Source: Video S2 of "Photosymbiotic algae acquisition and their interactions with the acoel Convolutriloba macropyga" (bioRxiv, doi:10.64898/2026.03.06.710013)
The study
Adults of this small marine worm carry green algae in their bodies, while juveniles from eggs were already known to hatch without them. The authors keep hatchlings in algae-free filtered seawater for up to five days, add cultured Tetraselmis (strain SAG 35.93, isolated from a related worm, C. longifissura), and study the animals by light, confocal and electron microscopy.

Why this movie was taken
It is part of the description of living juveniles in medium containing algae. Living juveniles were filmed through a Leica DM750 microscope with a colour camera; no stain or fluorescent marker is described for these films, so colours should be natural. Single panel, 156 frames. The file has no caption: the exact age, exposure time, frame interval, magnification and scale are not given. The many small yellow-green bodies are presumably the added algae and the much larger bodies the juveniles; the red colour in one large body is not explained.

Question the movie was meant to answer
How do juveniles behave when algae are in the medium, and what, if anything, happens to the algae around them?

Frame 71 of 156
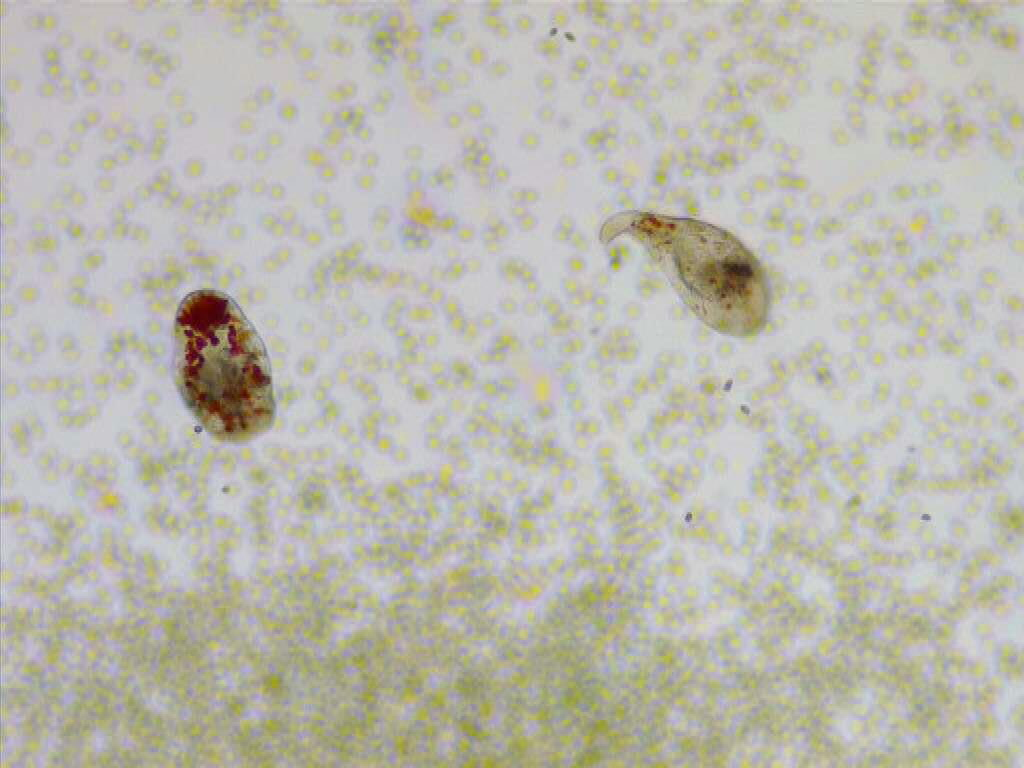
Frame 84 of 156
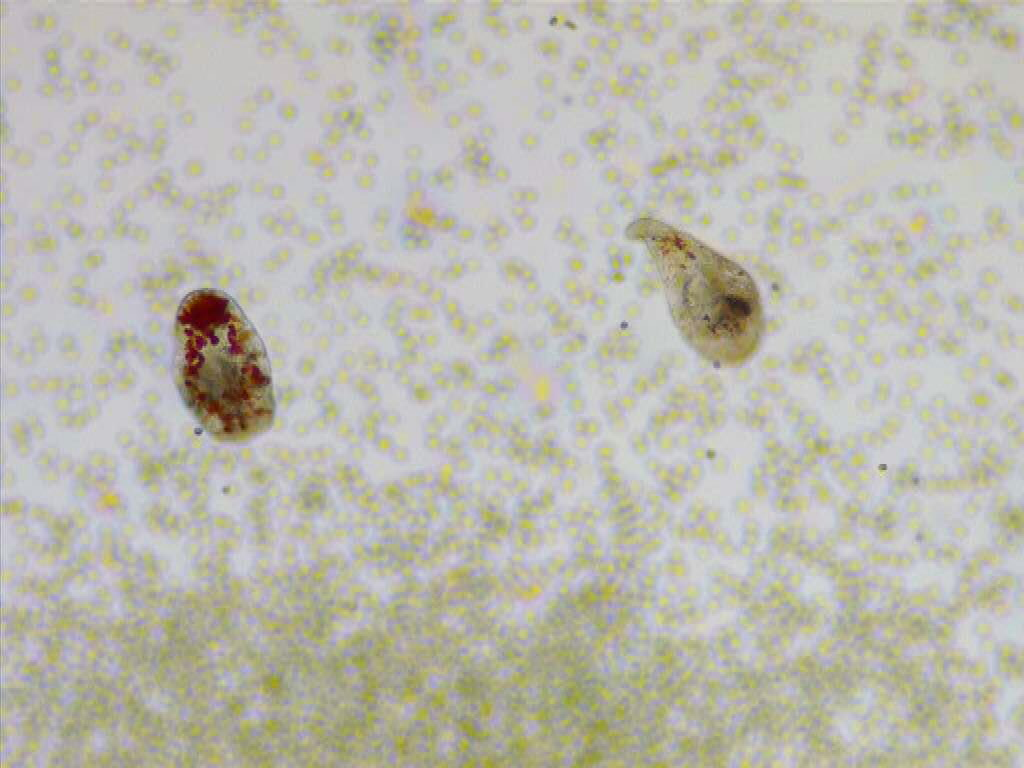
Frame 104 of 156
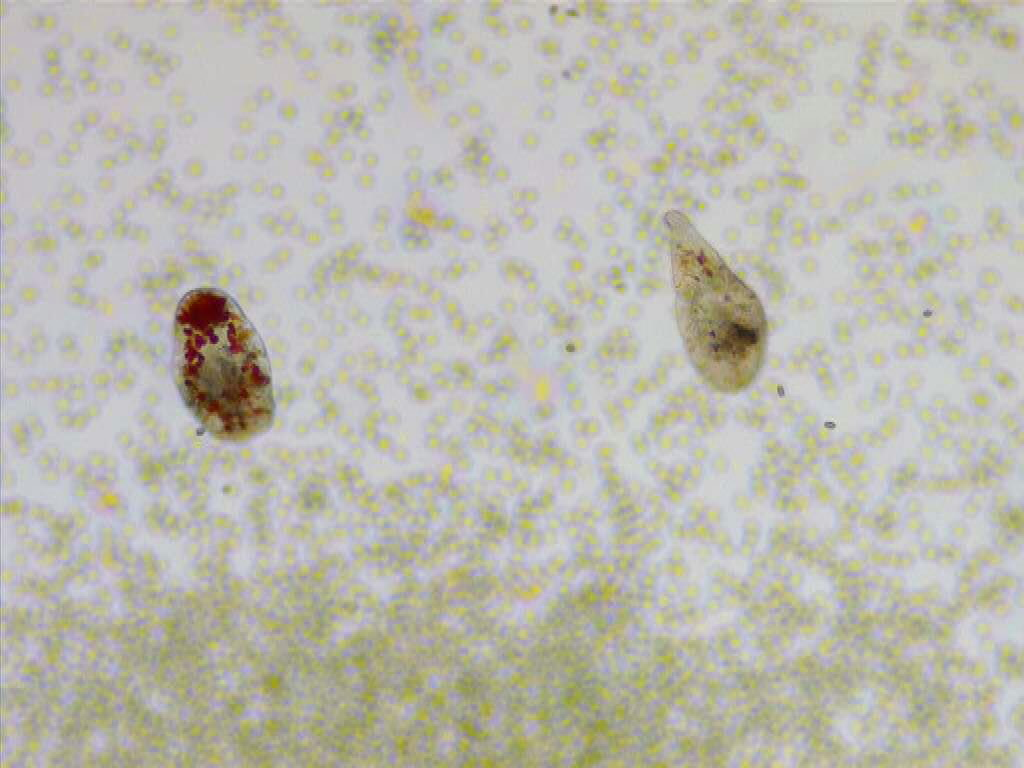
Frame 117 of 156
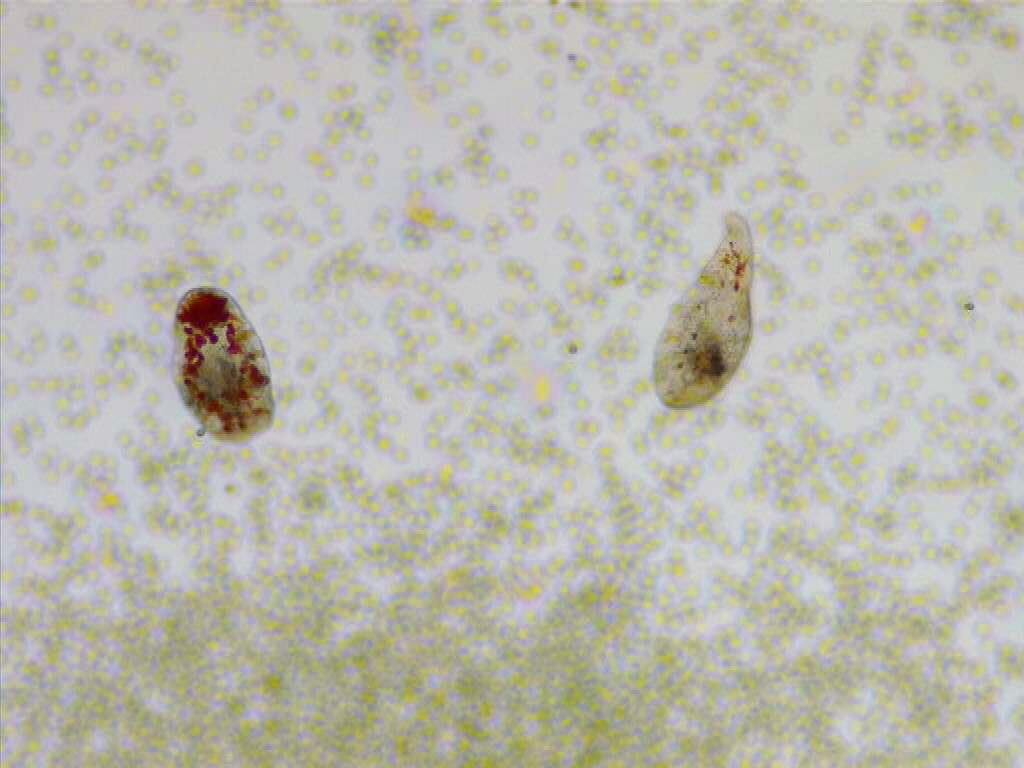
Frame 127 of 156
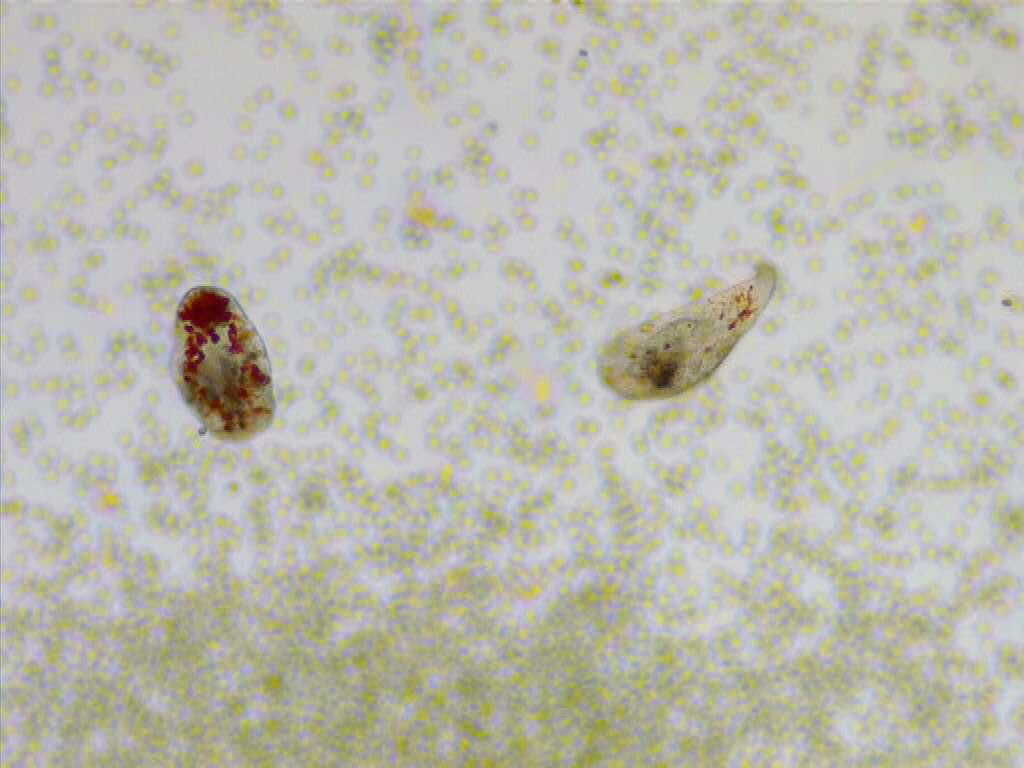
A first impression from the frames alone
A suspended cell appears to recirculate: drawn to the head, passed out beside the inner flank, stalled, then drawn back. Seen: a pair reaches the head (71-76) and a single dark body then appears beside the inner flank. It moves backward and outward, curves and slows (76-102), hardly moves for about 15 frames (102-117), then shifts back toward the worm as the head swings to that side (120) and pales out. Inference: a slow, curved worm may run a local eddy, so the same few cells pass the head or body more than once. Re-presentation could help an animal that captures few cells per pass. The link between the incoming pair and the outgoing body is not directly traced, but the later outward, stalled and returning body looks continuous.

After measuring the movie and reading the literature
Turning worm draws pushed-away cells back in
A young worm's water current pushes small bodies away beside and behind it, and as it turned on the spot six of them were drawn back once the head end faced them.

Limits first: this is one juvenile, with no scale, frame interval or depth; return is not shown in the other three movies; capture is not seen.

The first reader saw a suspended body leave the worm's inner flank, stall and come back, and suggested a local eddy. The path is real; the eddy is not needed. The body leaves at about 8 px per frame, stays within 3 px at frames 104-118, at up to 118 px (about half a body length) from the worm, and moves back from 119 until it fades at about 124. It moves 27 px itself between 118 and 122, while the background does not drift. Its link to the pair that reached the head at 71-73 stays unproven, because several faint bodies appear at 74-75.

It is not a single event. Of 48 tracks, 26 have an outward leg and 7 of those go out and then in. In six of the 7, motion turns inward as the worm's heading comes to about 50-80 degrees from the body; the seventh, drifting specks, does not fit. Two of the six are the incoming pair, which had been pushed 65-73 px outward while the worm's side and tail faced them. The returns are not universal: 13 of 26 tracks are out-only. One of these duplicates the reader's body, 7 never came near the forward sector, one had been ahead earlier, and 4 short ones did reach it without a measured return.

Pooling all tracks shows why. Bodies within 20 degrees of the heading move inward in 98% of 83 samples; at 100-120 degrees 89% of 94 move outward; the change lies at 60-80 degrees (samples within a track are not independent). So one current, in at the head and out beside and behind, turns with the animal. A body pushed aside is drawn back when the turn brings it into the forward sector. The returning body moves tailward, as ordinary inflow does. Cilia as the driver are inferred, and the bodies are only presumed to be algae. Motion out of focus could hide other flow.

Video S1 shows the same in and out pattern (30 and 19 tracks) without a clean return; S3 had too few tracks.

The preprint already reports flow of medium and algae toward the animal in this movie. Figures 1, 2, 3, 6 and 7 plot no flow. The nearest paper opened discusses how ciliates orient to avoid reprocessing water. What is left is a measured sign change with bearing and six returns in one turning worm. Beads around tethered and turning juveniles would test whether turning raises second encounters or capture.

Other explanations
Closed eddy fixed on the inner side (about 5%): for, curved returning paths, all on the turning side; against, the body stops about 15 frames, and six bodies at different distances wait for the head to face them. Missing test: depth-resolved velocity, which cannot be done here. 
Only the worm moves (rejected): the body moves 27 px by 122. 
Different particle returns (under 5%): a dark body is present in every frame inspected across the overlap. 
Self-propelled algae (under 5%): paper says always non-swimming; the sign of motion follows worm bearing. 
Worm's advance pushing bodies: against, forward bodies move toward it; it may explain the short outward legs at low bearing. 
Sticking during the stall: not excluded.

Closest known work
Nearest opened: PMC12854670, eLife 2026 (passages). Same: ciliary feeding flow; it says sessile ciliates actively regulate orientation to avoid recirculating currents and reprocessing depleted water. Differs: protists and models; here a turning animal brings back displaced bodies. It cites Pepper 2010 on eddies near filter feeders, not found by search and not read. 
Source preprint (opened): same movie and inward flow; no single-body tracks, outflow or return. 
PMC3751302, pilidium larva (abstract passage only): a current carries prey past, then active capture; no return after a turn in what I read. 
Left as new: the bearing-dependent sign and six returns, in one worm.

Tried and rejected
Drift; particle swap over fixed cells; return by worm motion only; S1/S3 search, no convincing case. My first draft called the return a single event; a check showed that was wrong. First S1 search used a looser worm mask and crashed before S3; a check produced no printed output; blobs inside the worm not used.

